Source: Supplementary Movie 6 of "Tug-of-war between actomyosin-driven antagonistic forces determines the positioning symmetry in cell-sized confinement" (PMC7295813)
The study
The authors enclose actin-intact cytoplasmic extract of Xenopus laevis eggs (metaphase) in lipid-coated water-in-oil droplets, flattened between PDMS-coated glass, and study how actin and myosin organise and position material in a cell-sized space. There are no cells in the droplets. Nocodazole is added to block microtubules.

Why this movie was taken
It compares drug treatments that alter actin nucleation or myosin activity. Five rows, one droplet each, labelled from top: control; CK666 10 mM (inhibits actin nucleation by the Arp2/3 complex); calyculin A 300 nM (raises myosin activity by blocking dephosphorylation of its light chain); Y27632 100 µM and Y27632 1 mM (lower myosin activity). Left column, yellow: fluorescence, TMR-LifeAct, which binds actin filaments. Right column, grey: bright field of the same droplet, which can show organelles and other cytoplasmic material. Kept at 20 °C; chamber height 100 µm. Clock in m:s, 0:00 to 3:00; 61 frames, about 3 s apart. Scale bars 100 µm.

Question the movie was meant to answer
How do actin and cytoplasmic material behave over time in each droplet, and does this differ between treatments?

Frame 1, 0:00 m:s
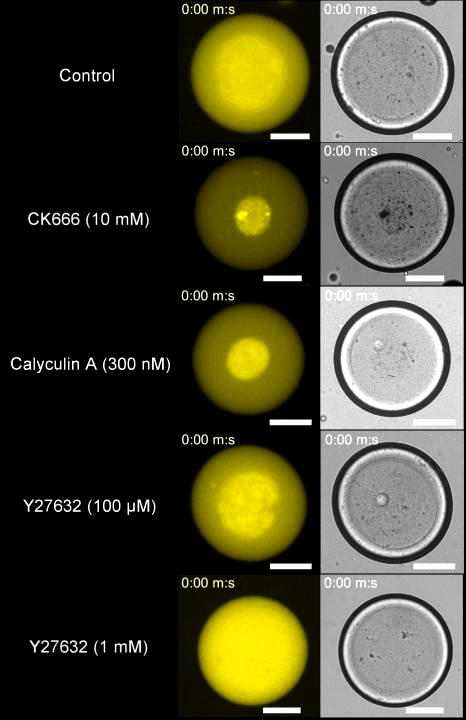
Each droplet is a cell-sized compartment of metaphase egg cytoplasm, in which actin keeps assembling into filaments and disassembling while myosin II pulls on the filaments. With microtubules blocked, any large-scale movement most likely comes from this actomyosin network. Where filaments are connected well enough to pass on tension, myosin can shrink the network and drag trapped organelles with it, while fluid seeps out. The drugs test this balance: CK666 removes Arp2/3 branching, calyculin A keeps myosin light chain phosphorylated, and Y27632 blocks Rho kinase, lowering that phosphorylation.

At clock zero the droplets already differ, so some organisation preceded the recording. The control's LifeAct-labelled actin fills most of the droplet, with a broad, only slightly brighter interior and scattered particles. With CK666 and calyculin A, actin is gathered into a compact central mass within a dim periphery; dark cytoplasmic material clusters there too, most densely under CK666, suggesting the network has carried cargo inward. At 100 µM Y27632 the mass is wide, uneven and ragged-edged, so the remaining myosin activity probably still condenses it. At 1 mM actin is nearly uniform, as expected if tension is too low to gather it. A single frame cannot show whether these masses are steady, contracting or being renewed by inward waves.

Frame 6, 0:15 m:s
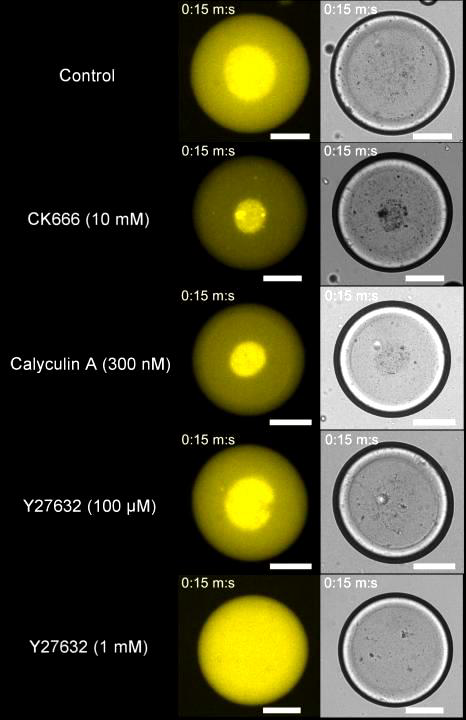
Contraction is under way in four of the five droplets, with myosin probably pulling a connected actin network inward faster than new assembly refills the periphery. The control changes most: over 15 s its broad actin-rich interior draws steadily into a round, sharp-edged, brighter core roughly 145 µm across, and cytoplasmic particles move toward the centre at up to about 0.4 µm/s. Rising LifeAct signal as the area shrinks fits filaments being concentrated, although local assembly could contribute.

At 100 µM Y27632 the ragged mass also compacts and brightens, but a notch persists on one side, so tension or connectivity is probably uneven there. The calyculin A and CK666 masses, already compact, tighten modestly, with cargo packed inside them; contraction therefore continues under CK666. At 1 mM, actin stays nearly uniform and the particles do not move, so contraction has not visibly begun there, as expected if low myosin activity delays or prevents it.

The control's diffuse state at clock zero was thus an early stage of contraction, so some of the starting differences reflected timing. Whether contraction repeats is still open.

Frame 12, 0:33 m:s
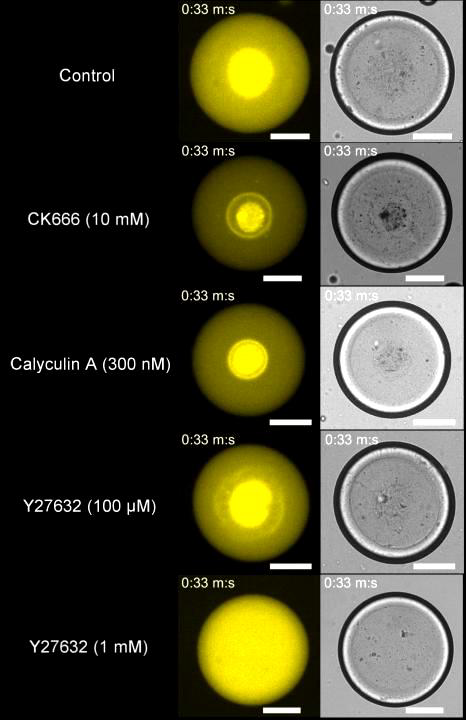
New rounds of contraction follow the first gathering of actin, so the compact CK666 and calyculin A cores were not an end state. In related work on these extracts, one global contraction first gathers organelles into a cluster and periodic inward actin waves from the droplet boundary follow (PMC13639344); this movie fits that order. In both droplets actin condenses close to the edge by about 0:12 and becomes an obvious thin closed ring by 0:18–0:21. The rings close at about 4 µm/s, slowing to 2 µm/s or less near the core. By 0:33 the calyculin A ring is docking on its core, while the CK666 ring still encircles a gap.

Presumably new filaments assemble near the edge until enough myosin and connections let them pull inward (PMC13639344 proposes polymerisation beneath the membrane, then myosin accumulation). Slowing in step with the remaining gap fits a network shrinking throughout. Ring formation under CK666 suggests that strong Arp2/3 branching is not essential.

At 100 µM Y27632, the core rounds up and its notch fills, but the surrounding actin gathers into patchy, incomplete arcs, consistent with weaker, uneven tension. The control core tightens slightly while a faint ring leaves its periphery. At 1 mM, actin is only starting to draw back from the edge.

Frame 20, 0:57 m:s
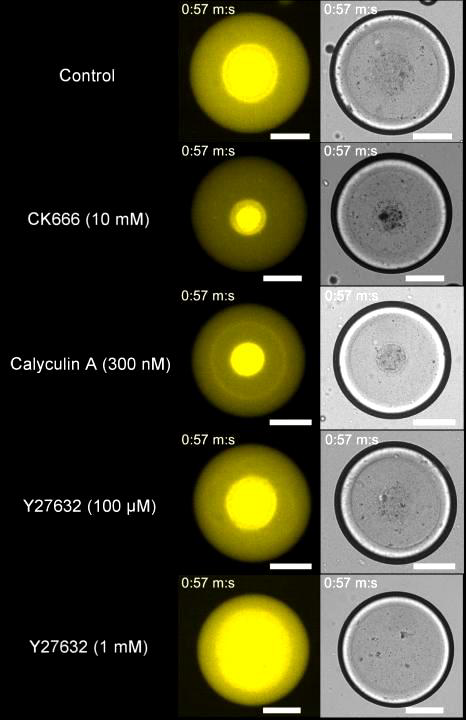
Contraction now proves cyclic: calyculin A delivers its ring into the core by about 0:36, the core tightens, and a new ring leaves the edge at about 0:51, clear by 0:57, some 39 s after the last. Part of that interval is probably the time needed to rebuild a contractile network near the edge. The control joins in: its ring closes at about 2–2.5 µm/s, slower than with calyculin A, and merges by 0:57, leaving a wider core, so new actin is being added to it.

Under CK666, the ring slows to below 1 µm/s and presses around the dense core as a halo, perhaps because packed cargo resists compression. At 100 µM Y27632, the patchy arcs join into a scalloped band that docks, so weak tension still completes a round.

At 1 mM, actin now withdraws from the edge into a broad, brighter interior, its front moving inward at about 1 µm/s. Particles inside that mass start to drift toward the centre at roughly 0.2 µm/s, while those outside it stay put. Residual myosin activity probably makes contraction late and slow here rather than absent.

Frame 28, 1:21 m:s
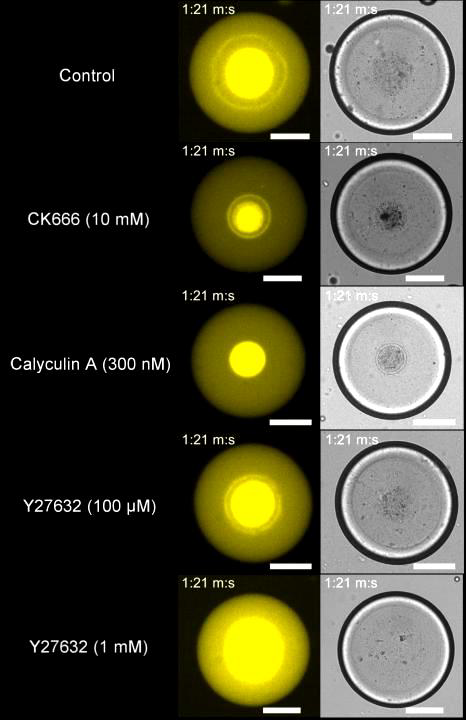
Actin renewal keeps feeding periodic contraction, with each droplet on its own schedule. The calyculin A ring closes at about 4 µm/s, slows sharply beside the core and merges by 1:18. Under CK666, the earlier halo blurs into the core while a new ring forms near the edge at about 1:00, clear by 1:06, some 48 s after the last. It slows from about 5 to 1 µm/s as it nears the core. The control's next ring leaves its edge at about 1:03, almost as soon as the previous one has merged, and is clear by 1:15, about 40 s behind it. The control periphery therefore hardly pauses between rounds.

The cores absorb successive rings without growing much, so filaments there are probably compacted and disassembled, returning subunits for assembly at the periphery. LifeAct is too bright in the cores to show which dominates. Cargo stays clustered and becomes denser.

At 100 µM Y27632, new arcs join into a more even ring than before, so remaining tension is better transmitted this round. At 1 mM, the edge of the actin mass retreats at roughly 0.4–0.5 µm/s and sharpens. Large particles inside it are carried inward at about 0.3 µm/s, some faster, and fine granules begin to collect centrally, whereas particles outside the mass do not move. Slow contraction under strong inhibition thus still transports cargo that lies within the network.

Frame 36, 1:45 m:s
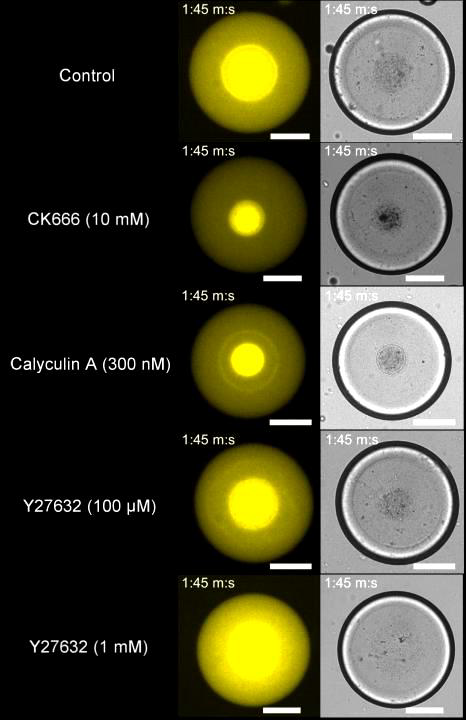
Ring delivery and peripheral rebuilding alternate again, consistent with steady actin turnover. The control ring slows beside its core and merges by about 1:42–1:45, widening the core from roughly 140 to 155 µm, just as the next faint ring starts at the edge. The CK666 ring blurs into its core, with no clear successor yet.

The calyculin A droplet shows a short rebuilding pause: its periphery stays featureless after the last merger while the core tightens slightly, then a faint ring starts near the edge at about 1:33, is clear by 1:42 and closes at about 4 µm/s. The interval of about 42 s since the previous ring suggests that, even with myosin kept active, the network must be rebuilt before it contracts again.

At 100 µM Y27632, the ring docks by about 1:36, leaving an uneven core edge, and another faint ring is already moving inward by 1:45. At 1 mM, the mass stops shrinking and its edge softens as actin just outside it brightens slightly, either because assembly refills this zone or because another weak pulse is starting. Fine granules and larger particles within the mass keep moving inward, but at only about 0.15 µm/s, while peripheral particles stay in place.

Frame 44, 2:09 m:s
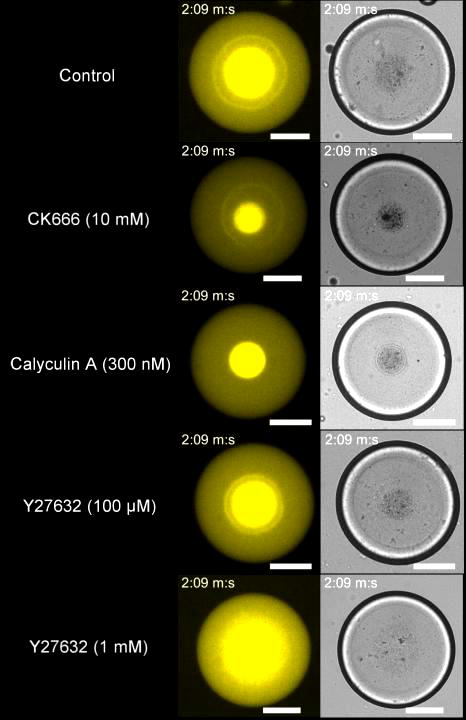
Peripheral actin rebuilds and contracts again in four droplets, but the cycles differ in regularity. With calyculin A, the ring closes at roughly 2 µm/s in its last stretch, slows to below 1 µm/s beside the core and merges by 2:00. The core, briefly widened, then tightens while the periphery stays featureless, so contraction of the core continues during peripheral rebuilding. The control core narrows too, and a ring is clear by about 2:00, some 42–45 s after its predecessor.

Under CK666, the next ring becomes clear only at about 2:03–2:06, roughly 55 s after the last and fainter than before, so its rhythm is not fixed. Without Arp2/3 branching, a sparser peripheral network may take longer to connect, although one droplet cannot establish this.

At 100 µM Y27632, uneven arcs join and close in on the core, showing another complete round under reduced tension. At 1 mM, a broad, faint band of actin creeps inward around the mass at roughly 0.5 µm/s, on all sides. It is far weaker than the rings elsewhere, so strong inhibition seems to leave a slow, low-amplitude second pulse rather than none. Granular cargo becomes denser centrally, and particles within the mass move inward at below 0.1 µm/s.

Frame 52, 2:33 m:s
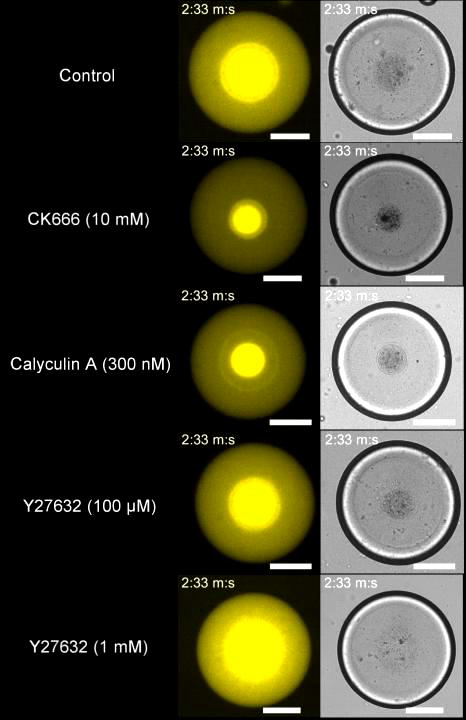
Four droplets deliver or rebuild contractile actin again, while their cores hold the cargo in place and it packs more densely. The control ring slows beside the core and merges by about 2:30, widening the core to roughly 160 µm, while another faint ring is starting near the edge. At 100 µM Y27632, the band also docks, leaving a fuzzy core margin, with at most a faint new ring.

The CK666 ring closes mostly before about 2:24, then creeps, persisting as a halo around the core at 2:33. This repeat strengthens the idea that dense, cargo-filled material resists compression, although less tension in a shrinking network would look similar.

With calyculin A, the core tightens slightly while the periphery stays almost featureless, then a ring becomes clear by 2:27–2:30, about 48 s after the last. Strong myosin activation thus does not make contraction continuous; rebuilding the peripheral network probably sets the interval.

At 1 mM Y27632, the faint inward band reaches the actin mass and fades into it, and the mass then narrows slightly. Cargo inside the mass, fine and coarse, still creeps inward at about 0.06 µm/s, while peripheral particles do not, so position inside or outside the contracting network seems to matter more than particle size.

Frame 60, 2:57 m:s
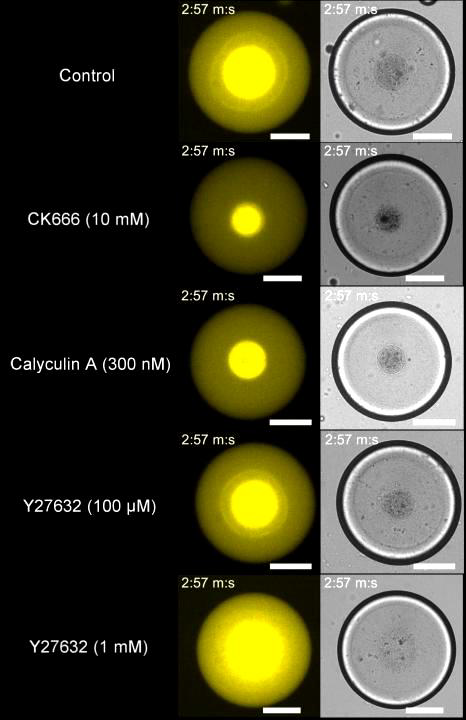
Four droplets keep alternating between ring delivery and peripheral rebuilding. The calyculin A ring closes at about 3–4 µm/s, creeps at below 1 µm/s beside the core and merges by 2:54, widening the core by about a tenth, then leaves a featureless periphery. The CK666 halo blurs into its core by about 2:48, with no clear successor yet.

In the control and at 100 µM Y27632, the cores first tighten, then new actin rings close in and are clear around them by about 2:54. The Y27632 ring joins up from faint arcs and stays denser on one side, so weak tension again contracts unevenly.

The control interval has lengthened from about 40 s to nearly 50 s, the 100 µM Y27632 interval from about 36 to 54 s, and the calyculin A intervals have crept up too. The lengthening CK666 interval may therefore partly reflect general slowing, perhaps as ATP or free actin falls, rather than missing Arp2/3 branching alone.

At 1 mM, the broad actin mass keeps its soft edge and narrows only marginally, with no further band visible. Its cargo forms a loose central cluster that is still darkening slightly, while particles outside the mass stay where they were, consistent with turnover nearly balancing weak contraction.

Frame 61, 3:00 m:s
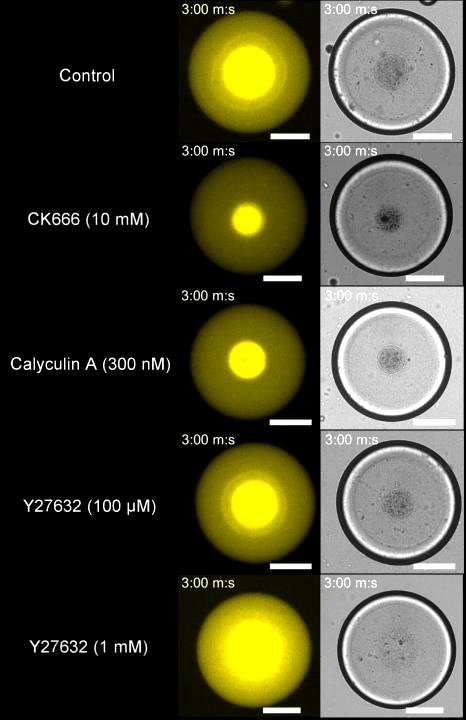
Little changes in these last 3 s, and the droplets stop at different points in their cycles. In the control and at 100 µM Y27632, the newest actin rings still surround the cores and edge inward at most slightly, with neither merged. The calyculin A droplet is in its rebuilding pause, with a featureless periphery. The CK666 droplet also shows no clear new ring, some 54–57 s after its last became clear, so this interval is at least about as long as the previous one. At 1 mM, actin stays broad and soft-edged around a loose cluster of cargo.

Over the three minutes, actin turnover and myosin tension together probably sustained periodic contraction and kept cargo central. That persisted under CK666, with calyculin A and at 100 µM Y27632, where contraction was less even. At 1 mM Y27632 no distinct rings formed: one late, slow contraction and a faint second pulse carried particles within the network roughly halfway or more toward the centre, but left others at the periphery and the cluster loose. This graded loss points to myosin activity setting how strongly the network contracts, though one droplet per treatment cannot settle differences in timing.

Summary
In each droplet, actin assembles into a network that myosin probably pulls inward, carrying cytoplasmic material. The control's broad actin-rich interior drew into a round core by 0:15, and particles gathered centrally. CK666 and calyculin A droplets began with compact cores, and the 100 µM Y27632 droplet with a ragged mass that rounded up by 0:33. New actin then condensed close to the droplet edge and closed inward as rings or arcs that slowed near the core and merged. Rings passed a point a quarter of the way in from the edge near 0:33, 1:12, 1:54 and 2:42 in the control; 0:18, 1:06 and 2:00 with CK666; 0:15, 0:54, 1:39 and 2:24 with calyculin A; and 0:21, 0:57, 1:42 and 2:36 at 100 µM Y27632. Cores widened as rings merged, then tightened. In the control the next ring left the edge almost as soon as the last had merged; calyculin A showed a short pause. Cargo packed steadily closer throughout: between 0:15 and 3:00 the control's cargo cluster shrank from roughly 70 to 45 µm in radius, although its actin core did not shrink. At 1 mM Y27632, actin drew back from the edge from about 0:30, later and more slowly, into a broad, soft-edged mass. One faint further band moved inward between about 1:45 and 2:25, and a loose cargo cluster formed.

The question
The movie answers this partly. It clearly shows repeated inward actin contraction and central cargo clustering in the control, with CK666, with calyculin A and at 100 µM Y27632 (rings or arcs at 0:33, 1:45, 2:33 and 3:00). Rings crossed the periphery at about 4 µm/s with calyculin A and CK666, but 1.5–3 µm/s in the control and at 100 µM Y27632, where contraction was patchier (0:33). The first two have smaller cores, so their rings start farther from the core, which accounts for part of that difference. At 1 mM Y27632 the front moved at about 1 µm/s. Particles inside the mass were still drawn in, mainly between 0:57 and 1:45, some from about 65 to 25 µm from the centre, but peripheral ones stayed. One droplet each cannot establish differences in core size, speed or rhythm. Myosin's role is inferred from drugs, not seen directly.

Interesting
First, ring intervals lengthen: about 40 to nearly 50 s in the control, 39 to 48 s with calyculin A, 48 to about 55 s with CK666, and 36 to 54 s at 100 µM Y27632. Falling ATP or free actin could explain this. I am moderately sure of the trend, but few cycles were seen. In related work such waves continue for more than two hours (PMC13639344), so this may be early settling rather than exhaustion. Longer recordings with added ATP regeneration or actin monomer would test it.

Second, rings slow beside the core roughly in step with the remaining gap, as expected if the whole network shrinks at an even rate; the CK666 ring then lingers as a halo (2:33). Cargo-packed material may resist compression there, or tension may fall. The slowing is clear but the cause of the halo uncertain. Extract cleared of organelles, combined with tracking of network speed, could separate these.

Third, at 1 mM Y27632, fine granules and large particles inside the actin mass both move inward, while particles outside it do not (0:57 to 3:00). Peripheral particles may rest on a droplet surface, or the weakly contracting network may not reach them. The difference is clear but its cause is not. Beads of one size placed at several depths and distances from the edge would test this.

